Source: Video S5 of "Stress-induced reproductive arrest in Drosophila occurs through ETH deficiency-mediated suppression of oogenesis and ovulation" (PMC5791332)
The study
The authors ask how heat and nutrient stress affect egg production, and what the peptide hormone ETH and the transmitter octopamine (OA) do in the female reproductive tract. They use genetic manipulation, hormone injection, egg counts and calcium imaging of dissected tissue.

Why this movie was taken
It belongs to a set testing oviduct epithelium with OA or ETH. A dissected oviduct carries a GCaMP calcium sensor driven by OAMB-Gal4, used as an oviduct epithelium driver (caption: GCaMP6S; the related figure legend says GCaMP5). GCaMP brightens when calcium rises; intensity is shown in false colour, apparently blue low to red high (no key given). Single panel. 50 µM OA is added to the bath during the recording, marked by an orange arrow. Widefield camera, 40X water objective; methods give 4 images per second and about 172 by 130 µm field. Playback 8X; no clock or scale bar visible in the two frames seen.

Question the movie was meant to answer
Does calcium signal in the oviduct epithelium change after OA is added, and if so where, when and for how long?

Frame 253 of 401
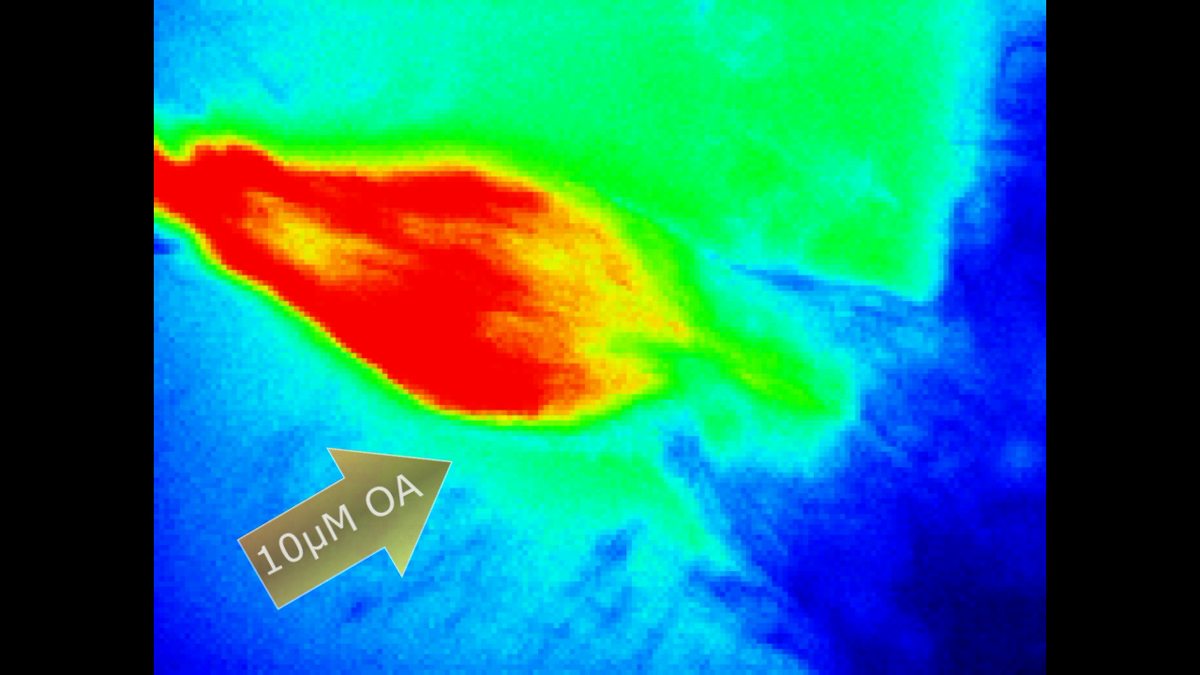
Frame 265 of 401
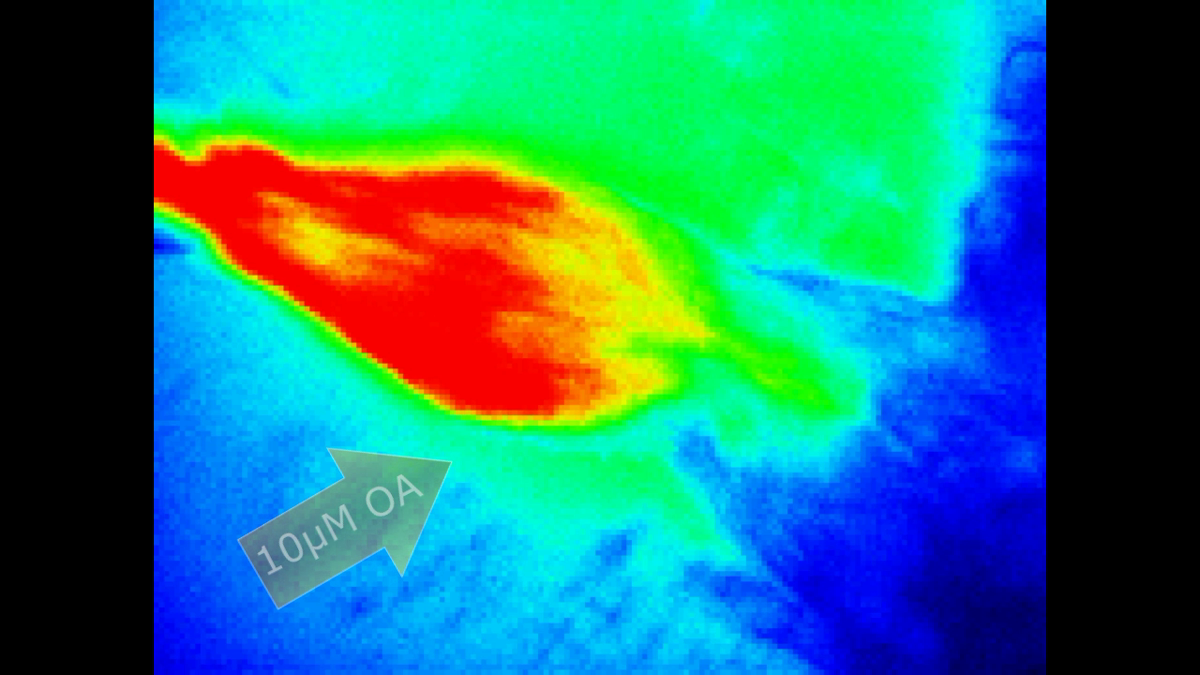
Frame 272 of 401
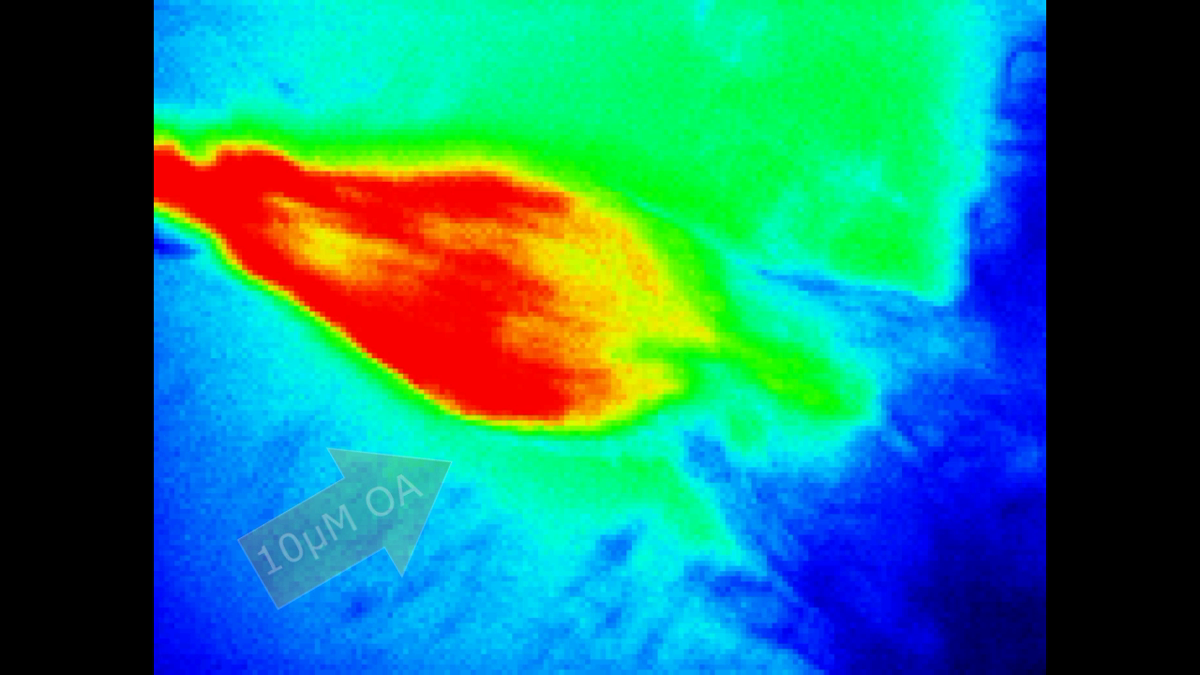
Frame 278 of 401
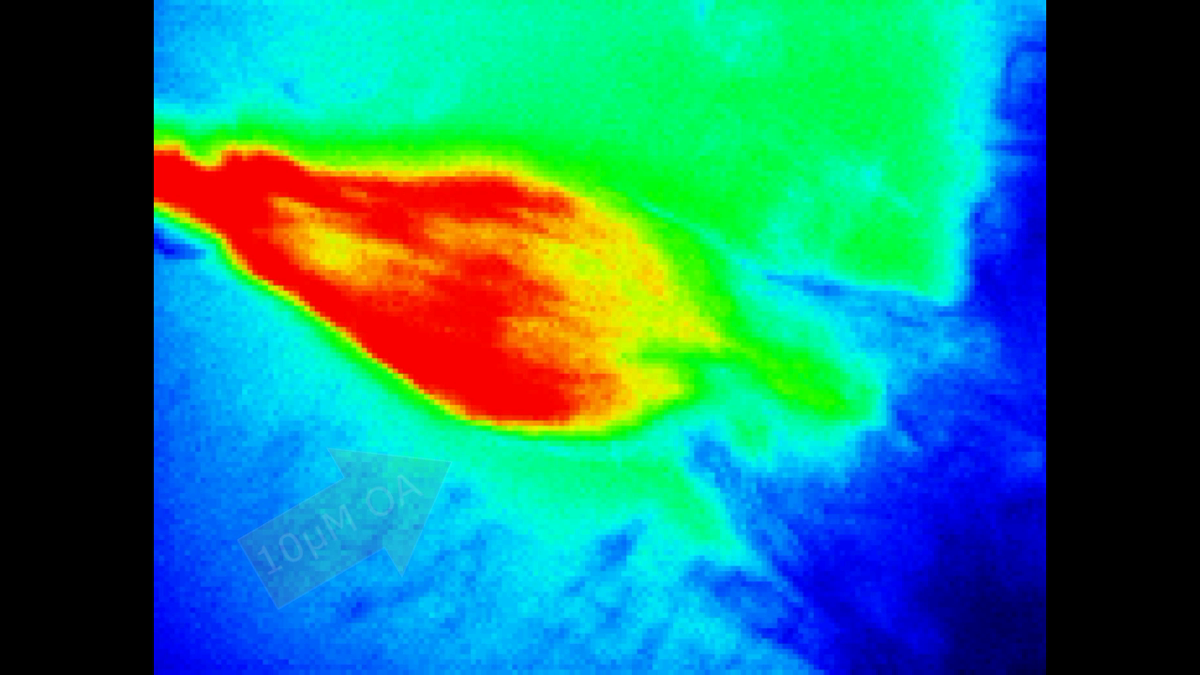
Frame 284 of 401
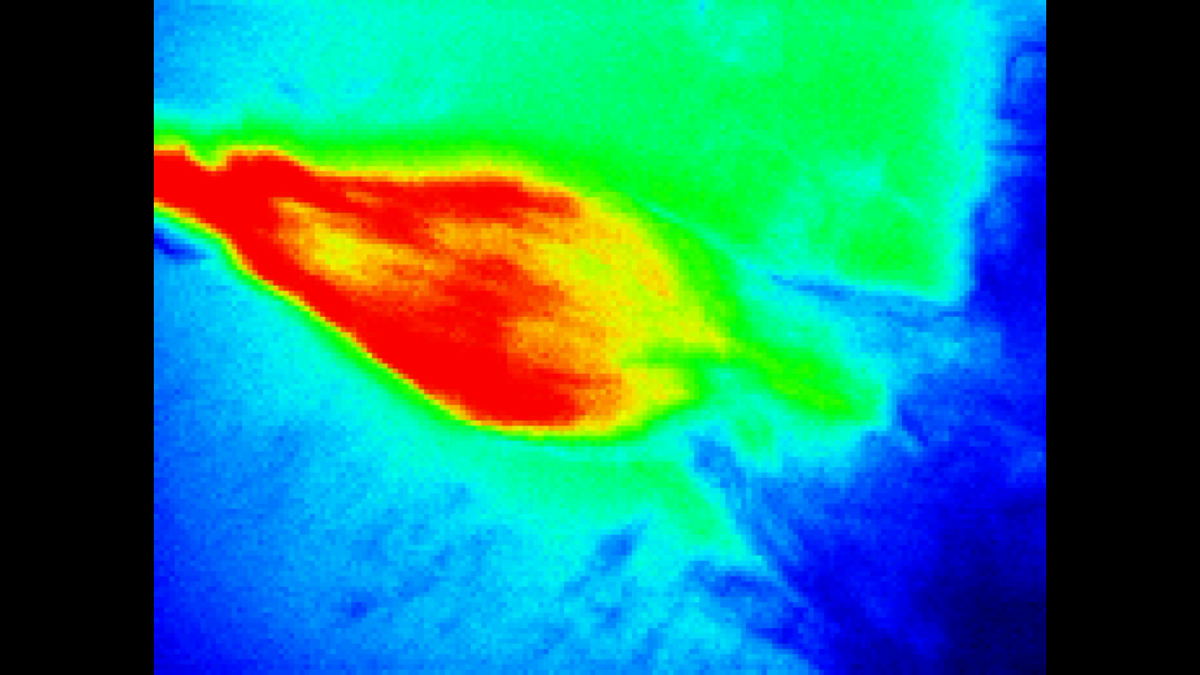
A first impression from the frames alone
The oviduct wall widens slowly while its calcium is falling. Seen: the segment changes from a spindle to a fuller bulb. Its free edge moves outward from about the plateau to the end while GCaMP signal falls, which would tend to make a thresholded outline shrink. The notes measured about 52 to 58 µm. Established: oviduct muscle here is circular, and octopamine is reported to relax it. Inference: epithelial calcium may precede muscle relaxation or fluid secretion into the lumen by many seconds, which would link the epithelial signal to a mechanical output in one recording. Direct muscle relaxation through another octopamine receptor, flattening or rotation would look the same.

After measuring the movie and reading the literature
One fly oviduct widened slowly after octopamine
In one dissected fly oviduct, octopamine was followed by a calcium rise, a shift of the tissue along its length and a steady widening of about 5 to 17 percent that went on while the calcium signal faded, but this duct was already widening slowly before the drug and two other ducts in the same paper did not clearly widen.

What could not be shown comes first. Of three ducts examined, only this one clearly widened after treatment. The octopamine movie S3 shows no clear widening of its duct before a follicle enters, and the ETH movie S6 shows none, although single-step controls there recover 5 and 10% stretches. There is no vehicle movie, z-stack or calcium-independent marker. Cause is therefore untested.

In the main movie the reader's observation is real. Calcium rises at frames 226-228, reaches a partly clipped plateau and declines from about 270. The tissue slides about 9.5 µm along its axis, ending near frame 320, so widths at fixed lines mislead. Following the tissue, three central sections widen 11-12% by half-maximum and 5-9% by gradient between frames 265 and 401. Wall texture gives 16-18% transverse and about 3% axial strain; from frame 321, with little clipping, 10.7% against 0.9%. All 6 axial slices widen. The method recovers synthetic stretches and reports 0.2% for dimming alone. The background does not move.

Several measurements cut against a simple story. The duct had already widened 6.6% before the drug, in 5 of 6 slices. The rate was slowing, 0.34 to 0.21% per ten frames, then rose to 1.0-1.3%, so octopamine coincides with an acceleration, not a start from rest. The neck-side section narrows, six-section means rise only from 41.9 to 43.2 µm, fixed-line means rise 3-7%, and thresholded area changes by +6 or -2% depending on the cut. Sign is consistent at the centre; size is not. Widening also begins on the calcium plateau, and spreading could dim each pixel, though summed signal still falls about 17%.

Relaxation of circular muscle is my leading reading at 40%, because late strain is almost purely transverse and the muscle has only circular fibres. Re-seating, rotation or flattening after the pull is nearly as likely (35%). Lumen filling and disturbance by the addition remain open.

The paper asserts oviduct relaxation within seconds, through epithelial receptors, calcium and nitric oxide, but its figures for this experiment plot intensity only. The nearest paper, Lim 2014, already proposes this pathway; recent optogenetic work reports contraction instead. What is left is one unplotted, timed example in one specimen, of modest interest. Dose (10 µM on screen, 50 µM in caption) and time per frame are uncertain.

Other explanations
1. Passive re-seating, rotation or flattening after the axial pull by contraction outside the field: 35%. For: a 9.5 µm slide lies between calcium and widening, an unlabelled strand is pulled 3.8 µm, the egg region shifts about 2 px and returns; in S3 the duct is repeatedly displaced after OA without clear widening. Against: sliding stops by about f320 but widening continues near 1% per 10 frames for 80 frames. One focal plane cannot separate it.
2. Lumen filling, secreted or pushed in: 13%. For: fluid secretion is a proposed output of epithelial OAMB (PMC2650798). Against: no lumen or volume seen.
3. Pre-drug drift or bath disturbance: 10%. For: 5 of 6 slices already widening. Against: drift was slowing, then rose 4-5 fold. Disturbance by addition is not excluded without vehicle.
4. Display artefact: 2%. Fading should shrink the outline, texture flow and edges agree in sign, dimming control 0.2%.

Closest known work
Nearest: PMC4123956 (Lim 2014, opened): states that OA relaxes the oviduct muscle and proposes epithelial Octβ2R and OAMB acting through NO for relaxation, plus fluid secretion. Same predicted direction. Left as new: only a timed example of calcium, sliding and width in one specimen.
PMC5791332 (source, opened): asserts relaxation in seconds; no width plotted in what I read.
PMC1526757 (Middleton 2006, opened): circular muscle only; proposes OA relaxes oviduct.
PMC2650798 (Lee 2009, opened): epithelial OAMB and CaMKII; proposes fluid secretion.
PMC10917510 and PMC11327148 (2024, opened): optogenetic stimulation of OA-receptor or octopaminergic cells drives lateral oviduct CONTRACTION, the opposite sign, different assay.
PMC2636784 (abstract only): mating-induced oviduct remodelling.

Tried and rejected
Fixed-position colour-threshold widths: tissue slides 9.5 µm. Patch registration direct to f201 giving 7 µm: mismatch after the colour change; chained registration gave under 1 µm there and 3.8 µm at the distal strand. Six-section edge means after f369: edge finder jumps, reported above as counter-evidence all the same. Flow across f225-241 not attempted, pattern changes too much; f241-285 flow is weaker evidence because of clipping. Repeat in S3 and S6: looked for, not found. Saturation, drift and frame repeats as sole explanation: rejected.

